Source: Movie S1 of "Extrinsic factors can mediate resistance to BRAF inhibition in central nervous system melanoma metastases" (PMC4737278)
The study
The authors review how metastases in different organs of melanoma patients respond to a BRAF inhibitor, and test in culture how BRAF-mutant melanoma cells respond to such drugs with or without cerebrospinal fluid (CSF).

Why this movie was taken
To follow ERK/MAP kinase activity in living cells. 5555 mouse BRAF-mutant melanoma cells stably express EKAREV-NLS, a nuclear FRET biosensor for ERK activity, so the nuclei are what is seen. False colour shows the FRET ratio: towards blue means lower ERK activity, towards red higher. Four panels: left, serum-free medium (DMEM); right, DMEM with 50% rat CSF; top, 0.1% DMSO (vehicle); bottom, 1 µM PLX4720 (BRAF inhibitor). Treatment is added at time 0; treatment names are absent from the first frame and present in the last. The printed clock runs from -01:00 to 12:00 (h:min). The matching figure gives one image every 5 min for 13 h and a 100 µm scale bar; the movie's own bar has no stated length.

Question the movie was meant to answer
How do ERK activity and the cells themselves behave over time in each medium, with and without the inhibitor?

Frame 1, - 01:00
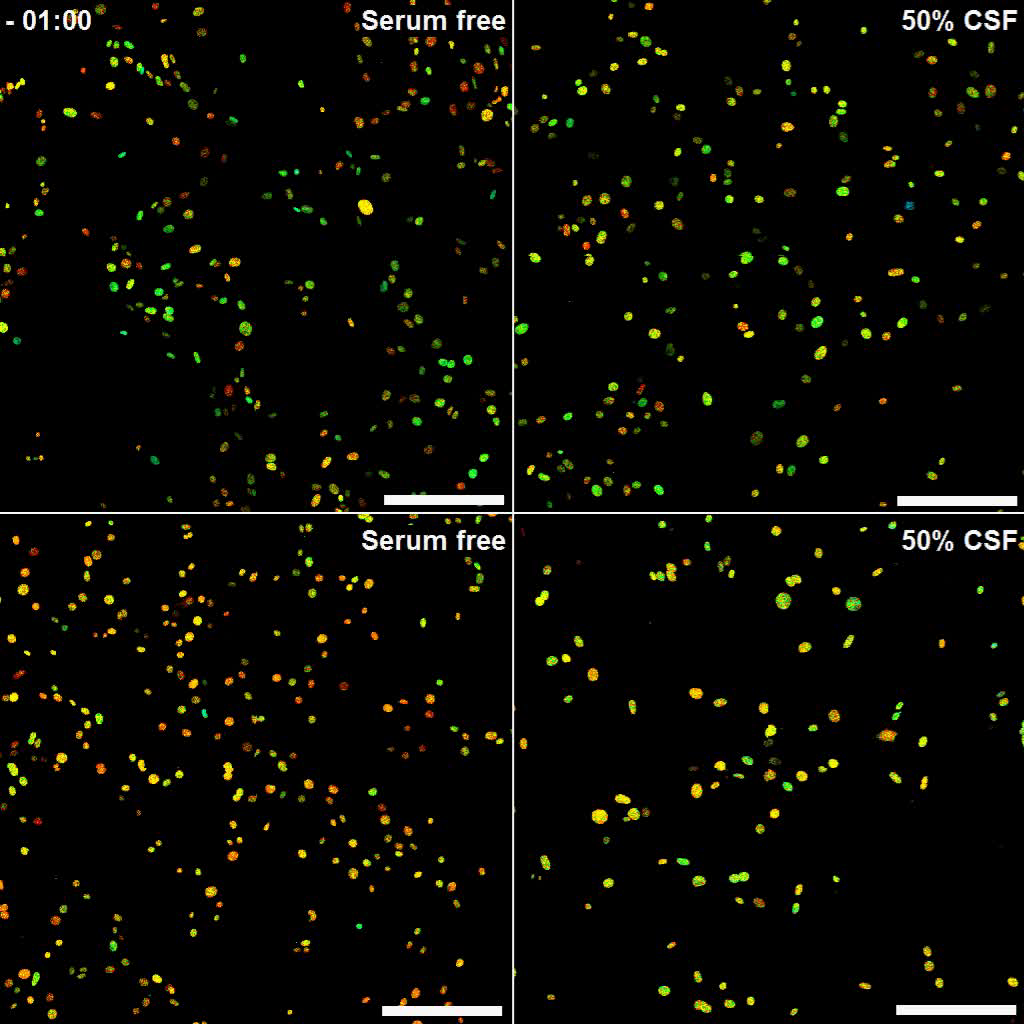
These mouse melanoma cells carry mutant BRAF, a kinase that typically signals without needing growth-factor input, driving MEK and then ERK to sustain proliferation and survival even without serum. Each nucleus holds the EKAREV sensor: when ERK phosphorylates its substrate segment, the segment binds a neighbouring domain in the sensor and FRET rises, while phosphatases reverse this. The ratio therefore reports the balance of nuclear ERK and phosphatase activity. PLX4720 should block mutant BRAF and lower the ratio. The experiment asks whether CSF, which probably supplies growth and survival factors, changes how deep or lasting that block is, and whether the cells survive it.

An hour before treatment, the pathway is active in all four populations: most nuclei sit at intermediate to high ratios, and only rare ones are very low, such as one in the upper CSF field. Neighbours in the same medium differ widely, so ERK output varies from cell to cell, perhaps with cell-cycle stage or feedback strength. The serum-free cells awaiting inhibitor already read higher than those awaiting vehicle, and the CSF field awaiting inhibitor holds fewer nuclei. Neither difference can be due to the drug, so each population is best compared with its own baseline.

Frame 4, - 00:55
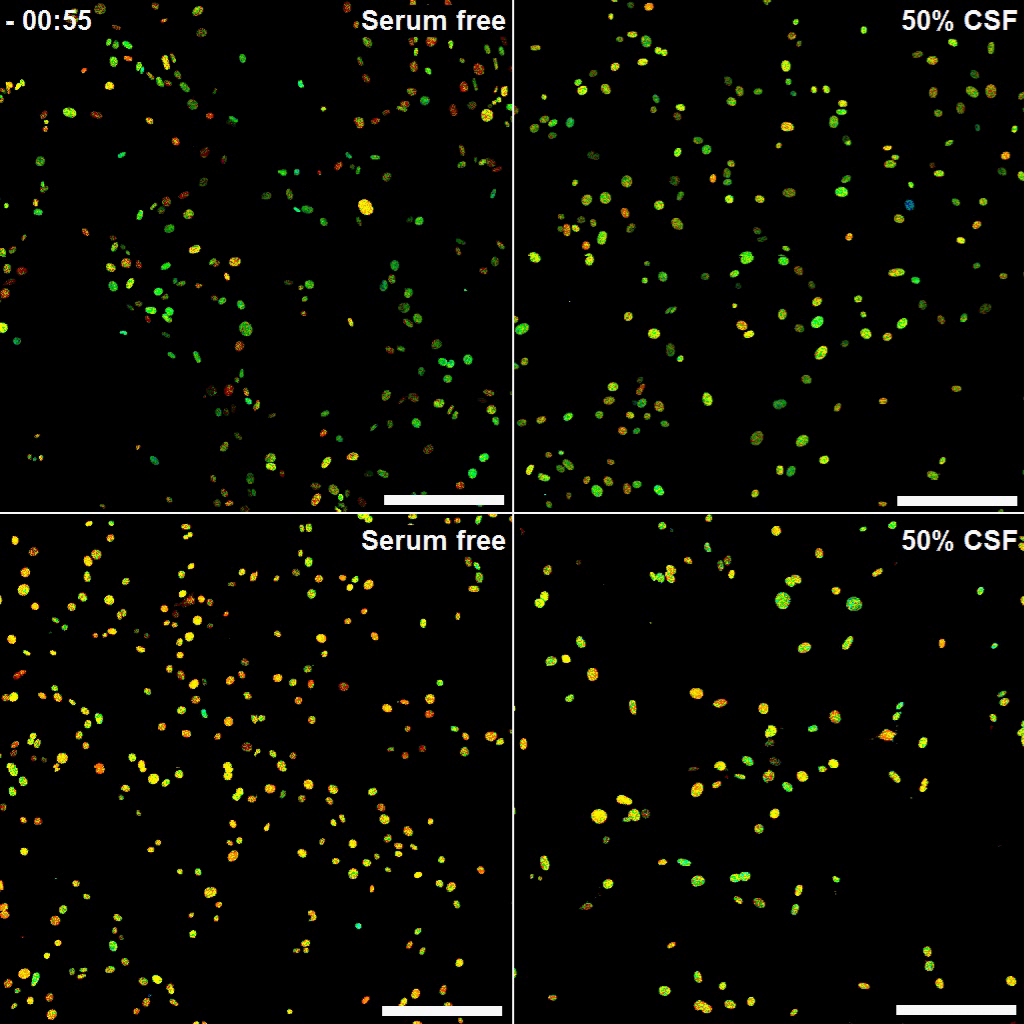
ERK activity stays near its baseline over these five minutes, as expected before any drug is present. Individual nuclei mostly keep their rank: the very low cell in the upper CSF field is still low, and the large nucleus in the upper serum-free field still reads well above most of its neighbours. The differences between cells therefore last at least minutes, which fits stable differences in pathway output or phosphatase level better than rapid independent flicker.

The ratio does slip slightly in about half of the nuclei, to a similar extent in both serum-free fields and the CSF field awaiting vehicle, and a little less in the CSF field awaiting inhibitor. Neither inhibitor, vehicle nor medium can explain a shift shared so widely. A small fall in ERK activity as cells settle after handling is possible, but one step this small could equally come from a change in focus or signal strength. Nuclei hardly move, and I see no clear completed division or death.

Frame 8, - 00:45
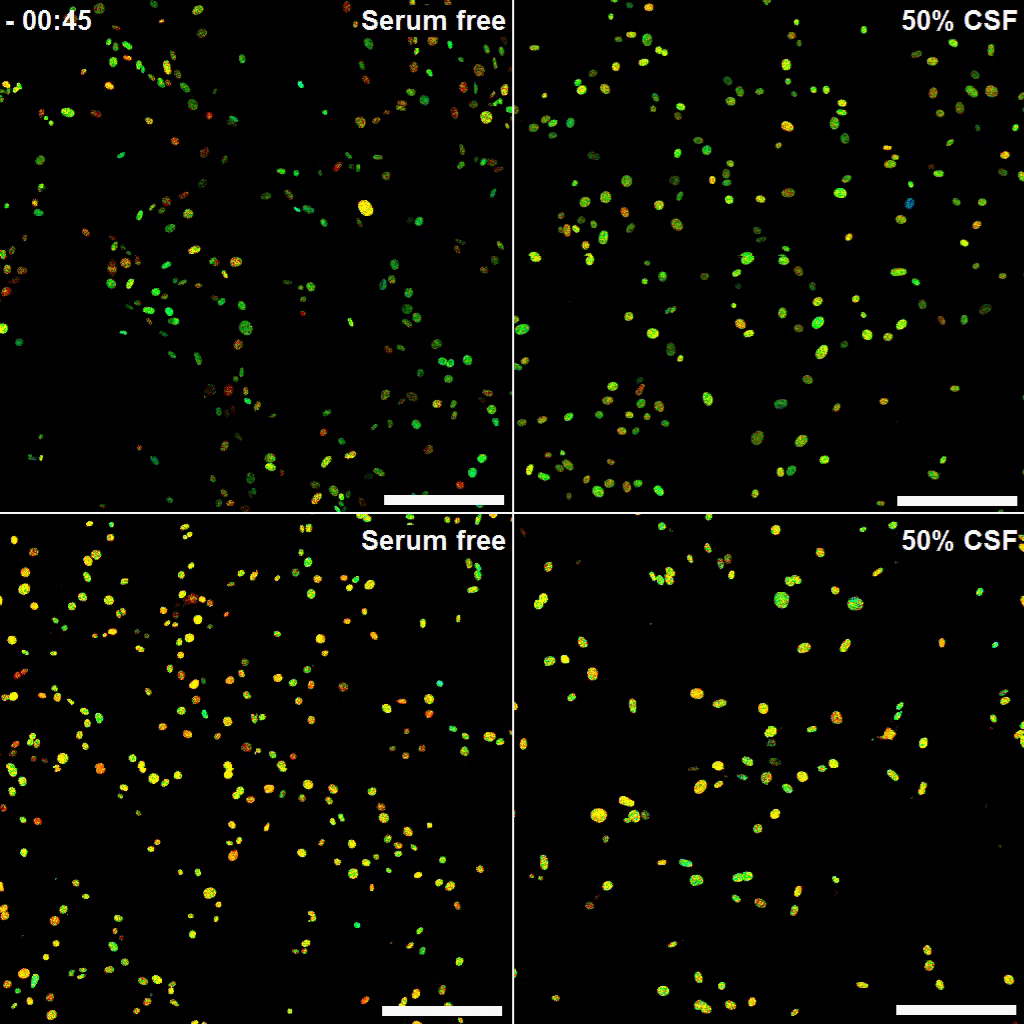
ERK activity remains substantial in all four populations, but it eases a little further in three of them: both serum-free fields and the CSF field awaiting vehicle. In each, about half of the nuclei move slightly toward lower ratios, while the CSF cells awaiting inhibitor hardly change. This second small step in the same direction makes a slow baseline decline more plausible than before. Probably ERK signalling is relaxing after medium change or handling, as phosphatases and feedback bring it down, although mutant BRAF still sustains it. Gradual bleaching or focus drift remains an alternative: nuclei in the serum-free field awaiting vehicle dim, and the one awaiting inhibitor briefly loses its image at -00:50, then returns with the same nuclei in place, so that gap is not a cell response.

Cell-to-cell differences persist: the very low CSF cell and the high, large serum-free nucleus keep their states. Nuclei scarcely move, with no clear completed division or death. Any later drug effect must therefore exceed this pre-treatment drift.

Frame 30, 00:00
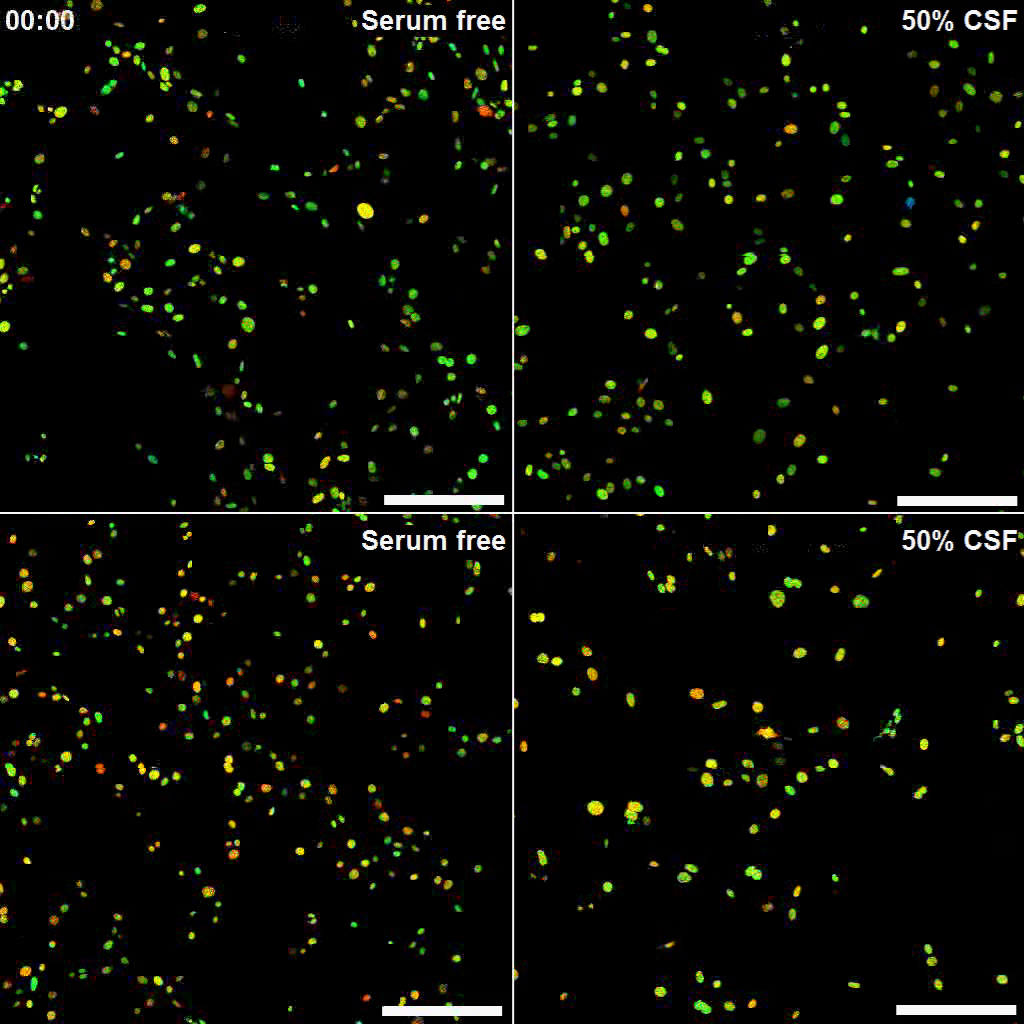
ERK activity persists up to the moment of treatment, so this is the last baseline before inhibitor or vehicle can act. Many serum-free cells awaiting inhibitor have eased further toward intermediate ratios, while both CSF populations stay broadly steady. In the other serum-free field, nuclear signal recovers after -00:25, so its earlier dimming was probably focus rather than progressive bleaching or lost signalling. The very low CSF cell and the large, high serum-free cell keep their states.

A few CSF cells are passing through mitosis, during which nuclear envelope breakdown frees the NLS-tagged sensor into the whole cell. A vehicle-field cell that was compact until about -00:30 fills with high-reading sensor by -00:20 and is low and branched by 00:00. In the field awaiting inhibitor, one cell already held spread, high-reading sensor at -01:00 and turns low and branched at -00:10, just as a neighbour newly spreads high-reading sensor. High and spread thus comes before low and spread, as expected for entry and then exit. In other work CDK1 also phosphorylates early EKAR-type sensors in G2/M (PMC12616953), so the high phase need not mean more ERK activity. None of these cells has met the drug yet.

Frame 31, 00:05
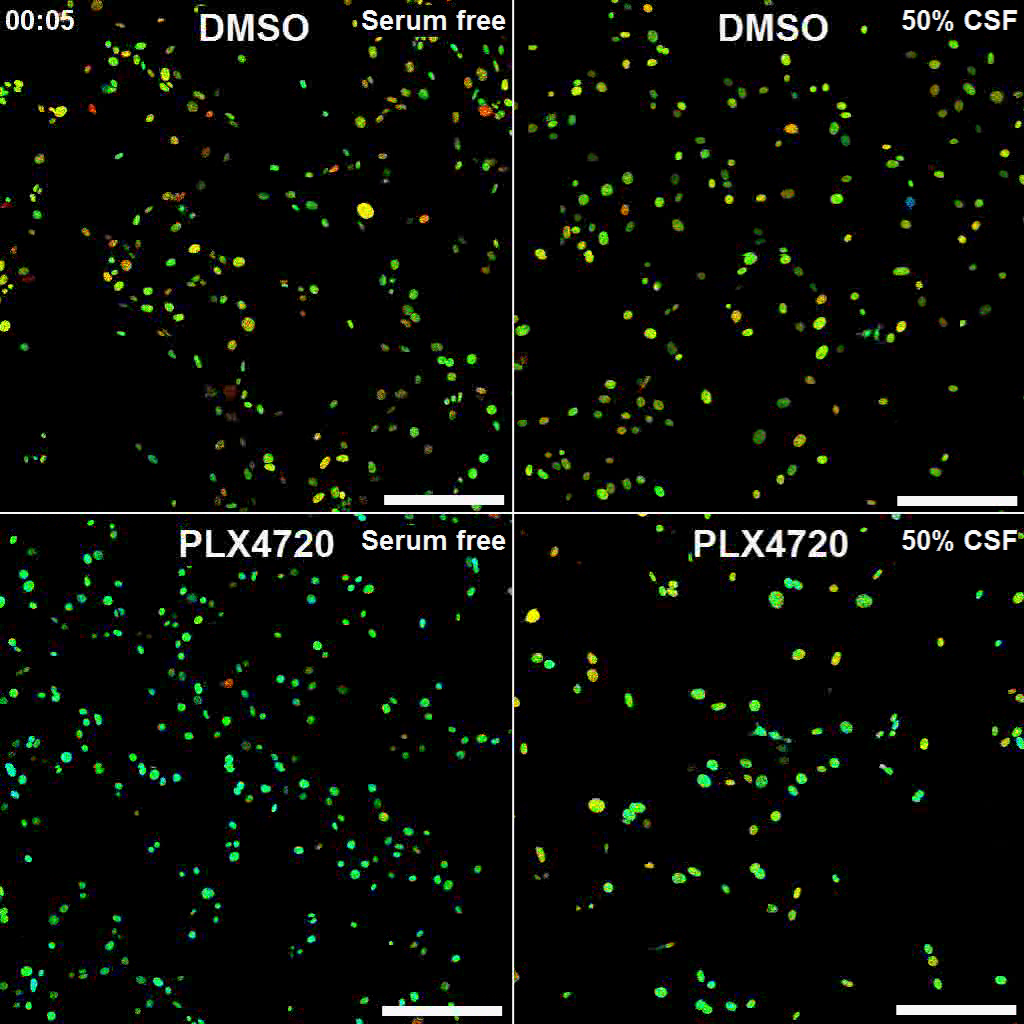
The inhibitor is shutting off mutant BRAF's output within minutes. More than nine in ten serum-free nuclei given PLX4720 fall, from intermediate or high ratios to low ones, while both vehicle populations hold near baseline. This drop far exceeds the earlier drift. Once PLX4720 blocks BRAF, phosphatases must be rapidly stripping phosphate from MEK, ERK and the sensor, so the pathway depends on continuous BRAF input. At least one rounded serum-free cell still reads high, perhaps because it is in mitosis, where CDK1 can phosphorylate the sensor, or because of a BRAF-independent input.

In CSF most nuclei also drop, but by less than half as much, and some, including some large ones, stay intermediate or high. CSF factors may sustain ERK through receptors, RAS and CRAF, though slower drug access could look the same this early.

The CSF cell whose spread sensor read high at 00:00 now reads low while still spread. The inhibitor and CDK1 loss at mitotic exit would both produce that drop, so it cannot be credited to ERK alone. No clear death follows yet.

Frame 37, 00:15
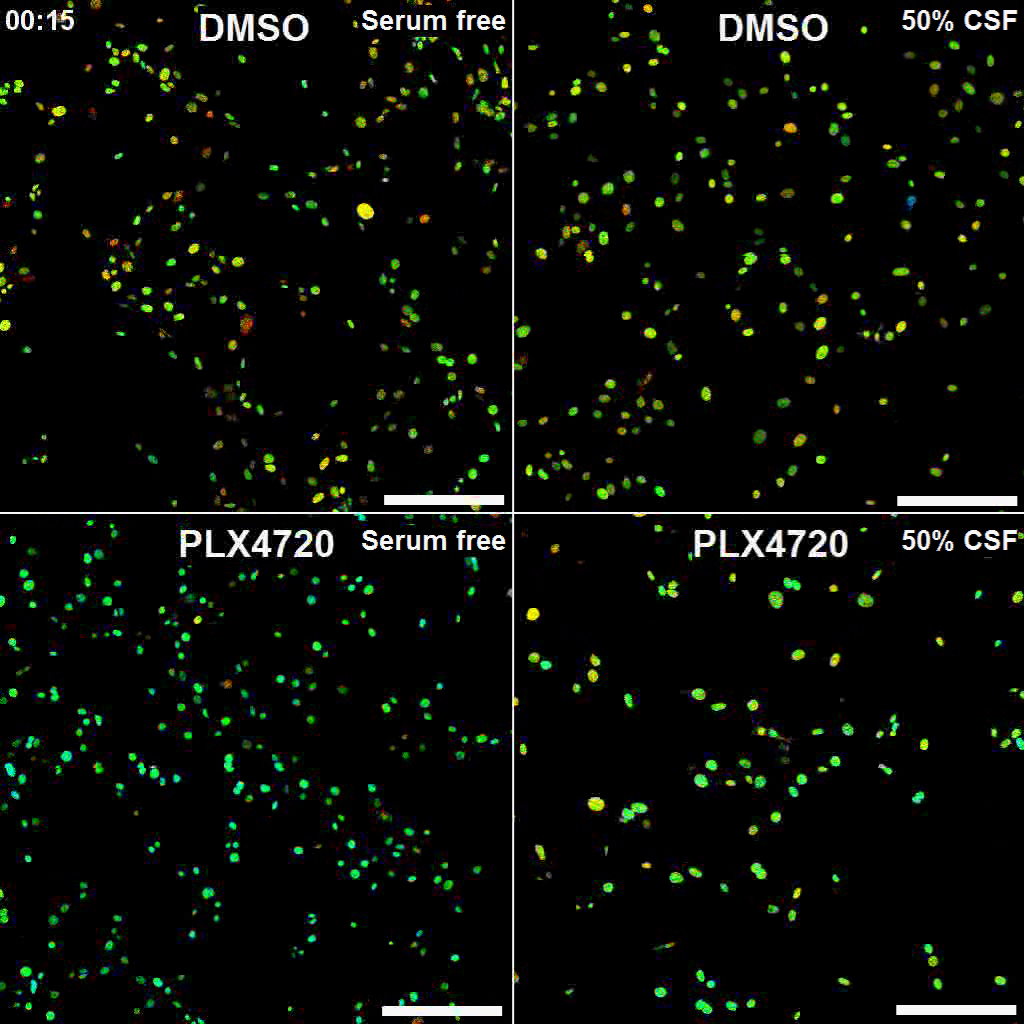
The inhibited pathway has settled quickly: serum-free cells given PLX4720 stay uniformly low, so most of the fall was complete within five minutes, and phosphatases now hold ERK output at this new floor. The rare high, rounded holdout persists but is fading. In CSF, ERK activity does not fall further to match; many nuclei remain intermediate, and several large ones still read high. This plateau weakens slow drug access as the explanation and favours CSF-supported signalling around BRAF, though ten minutes is short. Both vehicle populations stay near baseline.

In both CSF fields, the spread sensor withdraws from the angular cell outlines into pairs of small, compact bodies by 00:15. That fits mitotic exit, with re-forming daughter nuclei importing the sensor. In the inhibited field one such cell spread its sensor just before treatment and separates into two bodies now, so a cell already in mitosis can finish dividing after BRAF is blocked. No clear death is visible.

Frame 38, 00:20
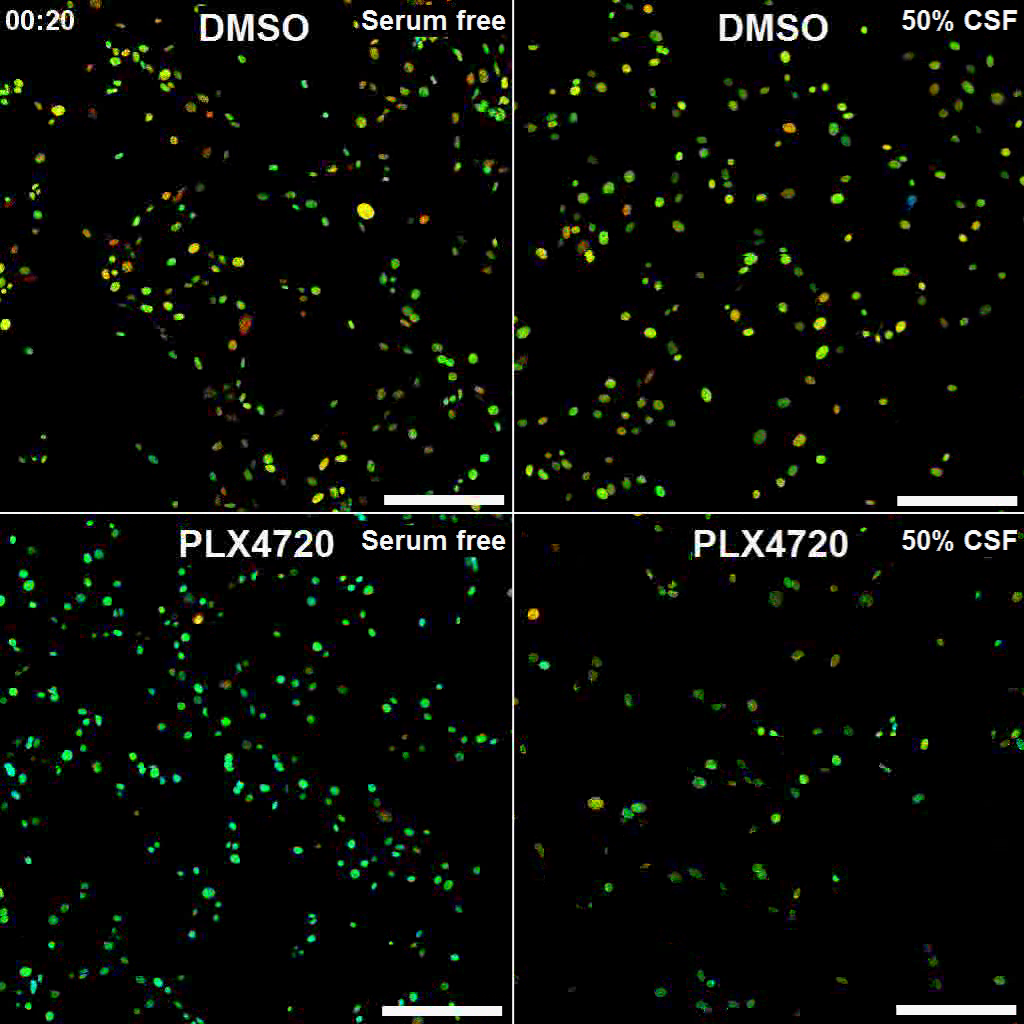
ERK output stays at its two inhibited levels. Serum-free cells given PLX4720 remain almost uniformly low, while CSF-treated cells still range from low to intermediate, with a few large nuclei high. CSF therefore continues to support partial signalling, and both vehicle populations hold their baselines. The sensor dims across most nuclei of the inhibited CSF field at once, but they stay in place and largely keep their ratios, so this is probably a focus shift rather than a further ERK fall or cell loss.

The serum-free holdout keeps fading, and a different cell, intermediate at 00:15, now swells and turns high. One cell falling as another rises suits two cells passing through a short state such as mitosis better than one lasting escape from the block, although neither has visibly divided yet.

In the inhibited CSF field, the angular outline has gone from beside two compact neighbouring nuclei. This strengthens the case for daughters completing mitosis after treatment. No death is clear.

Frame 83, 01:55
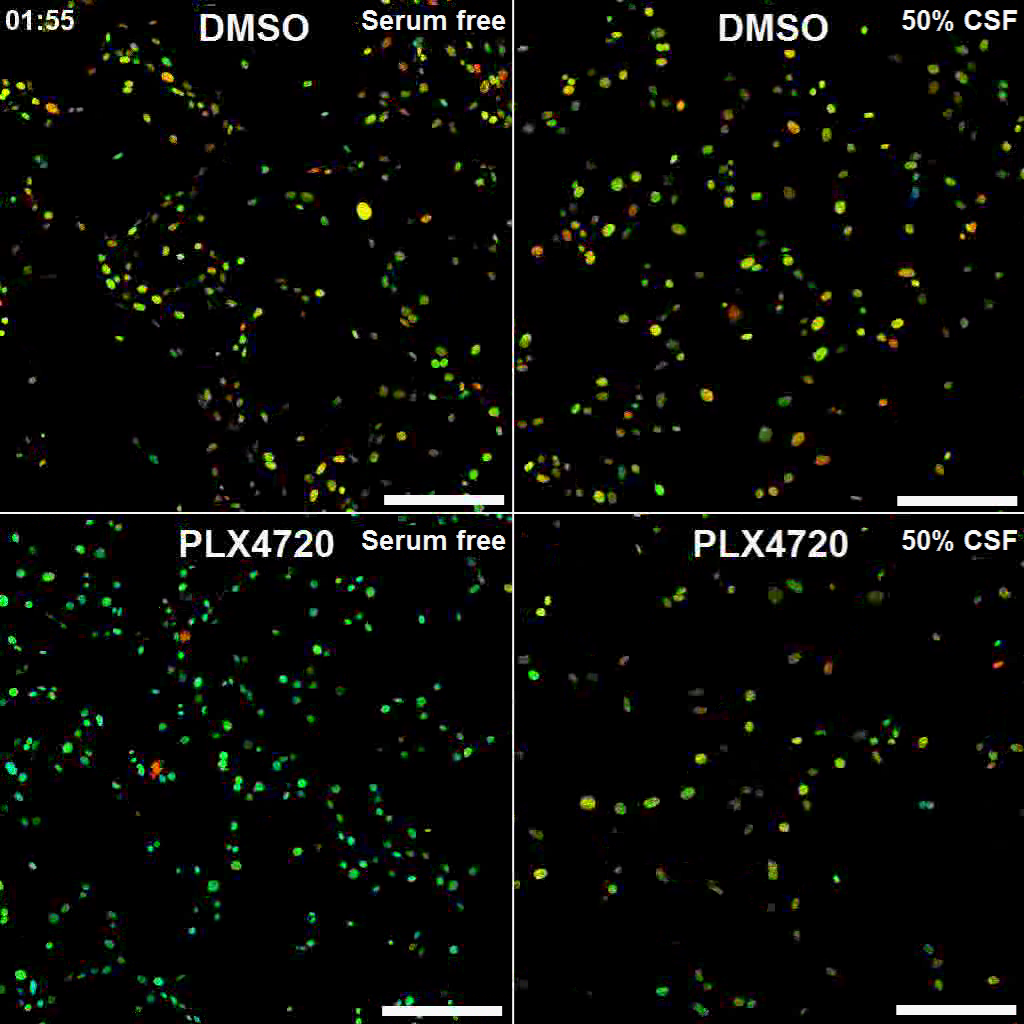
ERK output in the inhibited CSF cells climbs back while the block in serum-free medium holds. About a quarter of CSF nuclei read intermediate or higher at 00:20; about half do by 01:00 and two thirds by 01:55, with the climb slowing after about 01:40, whereas nearly all serum-free PLX4720 nuclei remain at the floor. CSF factors may be driving RAS and CRAF around inhibited BRAF, and loss of ERK-dependent negative feedback could help. Vehicle cells also rise, about equally in both media but much less, so some of the climb may be shared drift; yet drift alone would have lifted the serum-free inhibited cells too.

Cells divide under the drug in both media. One rounded, high CSF cell falls low by 00:35, becomes two-lobed, and is a pair of nuclei by 01:10. In serum-free medium the cell that rose at 00:20 turns low and two-lobed by 00:50 and then a pair, and another follows between 01:10 and 01:45. Their high phase arises while ERK is blocked, so it more likely reports CDK1 than ERK. Two more cells turn high by 01:55. There is no clear wave of death.

